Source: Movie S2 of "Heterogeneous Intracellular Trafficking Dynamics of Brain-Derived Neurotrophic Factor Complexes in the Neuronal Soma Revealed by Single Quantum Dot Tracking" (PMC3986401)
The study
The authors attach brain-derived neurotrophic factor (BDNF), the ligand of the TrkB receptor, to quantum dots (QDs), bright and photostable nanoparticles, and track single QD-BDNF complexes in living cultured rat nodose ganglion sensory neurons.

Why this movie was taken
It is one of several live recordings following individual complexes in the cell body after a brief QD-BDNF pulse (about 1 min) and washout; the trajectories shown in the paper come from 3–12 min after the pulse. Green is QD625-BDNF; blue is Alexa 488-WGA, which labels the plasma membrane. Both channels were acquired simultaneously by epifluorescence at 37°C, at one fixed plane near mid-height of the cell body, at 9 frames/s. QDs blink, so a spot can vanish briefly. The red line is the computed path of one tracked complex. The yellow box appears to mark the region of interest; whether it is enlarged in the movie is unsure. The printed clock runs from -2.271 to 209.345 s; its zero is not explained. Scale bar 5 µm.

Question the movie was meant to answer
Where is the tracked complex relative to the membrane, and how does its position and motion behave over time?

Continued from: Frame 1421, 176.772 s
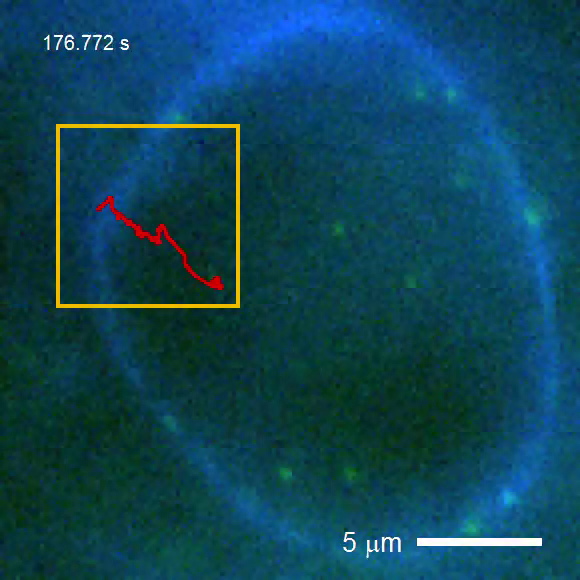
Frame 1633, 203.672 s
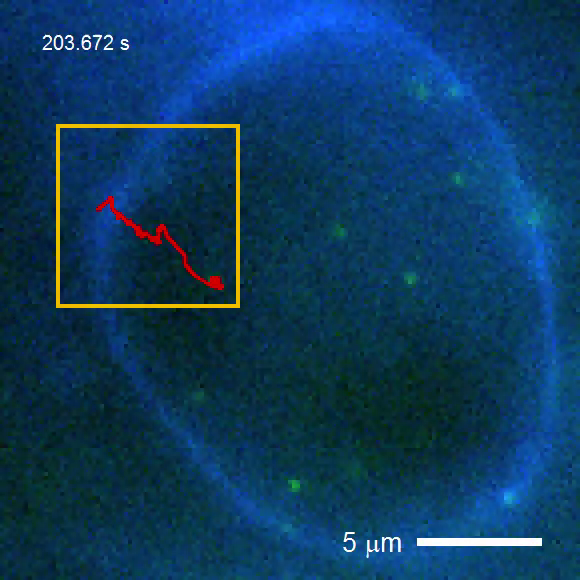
The tracked QD-BDNF complex remains parked in the deep cytoplasm, about two and a half minutes after it stopped near 51 s. QD signal continues around the path's tip, and new track at 178 and 186.5 s adds only to the edge of the same patch. Since it parked, the complex has stayed within about 0.4 µm, although much of the soma has crept by 0.3–0.8 µm, so it is not simply carried along with its surroundings. Tethering to a structure that drifts less is likely.

The rim complex seen at 176.8 s on the lower left does not enter the cell. It slides along the WGA-labelled membrane toward the base, covering about 4 µm by 183 s before it fades. The movement is almost all one way, so a membrane flow or cortical transport is possible, but a chance diffusive run is as likely.

A faint complex about 1.5 µm inside this rim, visible on and off since about 105 s, is seen again after a dark spell, so it did not come from the rim complex. A basal complex steps about 0.5 µm toward the base between 186 and 195 s, then stops, while its neighbour barely moves, which looks like a local step between tethers. Central and upper-rim complexes hold their sites.

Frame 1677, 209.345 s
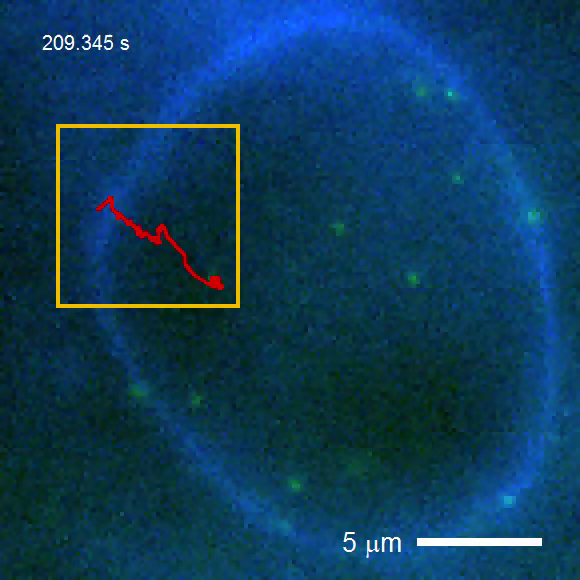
The tracked QD-BDNF complex shows no further transport as the recording ends, and its signal dims at the parking site in the last seconds. Its path still stops in the same patch, more than 4 µm inside the WGA rim, so the movie supports inward, probably motor-driven delivery by about 51 s, then a hold of over two and a half minutes. Tethering of an endosome remains an inference, since uptake, motors and docking partner were never seen.

On the lower left rim, a complex emerges faintly by 206.3 s, appears about 0.8 µm further toward the base by 207.5 s, then stays within roughly 0.2 µm. If it is one complex, this again fits surface receptor diffusing and being briefly trapped. The complex 1.5 µm inside that rim is visible alongside it, so the two are separate cargoes in different compartments.

The right-flank interior complex and the flank membrane patch each fade and return in place, as expected of blinking or small focus changes. Surface and held internal populations therefore coexist to the end.

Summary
In other neurons, BDNF-bound TrkB diffuses in the membrane, becomes confined, and enters endosomes that motors can carry. This nodose soma shows behaviour resembling these stages side by side.

The tracked QD-BDNF path starts at a complex on the WGA rim at 0 s, but only scattered points link this to the complex seen about 1 µm inside from 8.4 s. That complex creeps inward, nearly stalls at 20–30 s, sidesteps by 44 s, then makes two fast runs at 45.3–47.9 and 50.2–51.4 s (about 0.7 and 0.9 µm/s). It stops at 51.4 s, about 5 µm inside the rim, and stays within about 0.4 µm to the end, with QD signal at the site throughout.

Meanwhile, rim complexes wander, arrest and move again, most clearly at 33–50, 132–138, 161.6–166.2 and 176–183 s, while interior ones blink in place. The soma drifts about 1 µm in the first two minutes, so the drawn path somewhat overstates transport.

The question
Mostly answered. In the plane, the complex shows stop-and-go inward transport from 8.4 to 51.4 s, then confinement. The frames at 21.5, 48.1 and 74.6 s show this best. Its depth, measured against the rim itself, is too large for cell drift to explain.

The membrane start is less certain: gaps of 4.2 and 2.3 s are bridged by straight lines while other complexes cross the same stretch of rim. Internalisation is likely but inferred: uptake is not seen, and one focal plane cannot strictly exclude membrane above or below. The hold of over two and a half minutes is well supported.

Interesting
1. The tracked complex stops abruptly after its fastest run and stays nearly still while much of the soma creeps by 0.3–0.8 µm. It may dock at a structure that drifts less, or lose its motor. Confidence in the stop is high, in docking low: in another recording from this study, a cytoplasmic complex held for well over a minute ran again. Label Rab5, Rab7 and microtubules, and inhibit dynein.

2. The two central complexes are held separately. Between 80 and 95 s the left one falls back about 0.4 µm while the right one moves on with the soma, and their spacing changes by about 0.3 µm. Confidence is high for retention, low for location. Use z-stacks, an acid wash to strip surface ligand, and cytoskeletal drugs.

3. Rim complexes move 1–4 µm and arrest, and one held for over a minute moved again, suggesting reversible TrkB trapping. Confidence is moderate because blinking obscures identity. No uptake was shown: the lower left rim complex at 176 s slid along the membrane toward the base. Track at full frame rate with labelled clathrin, with and without dynamin or TrkB kinase inhibition.

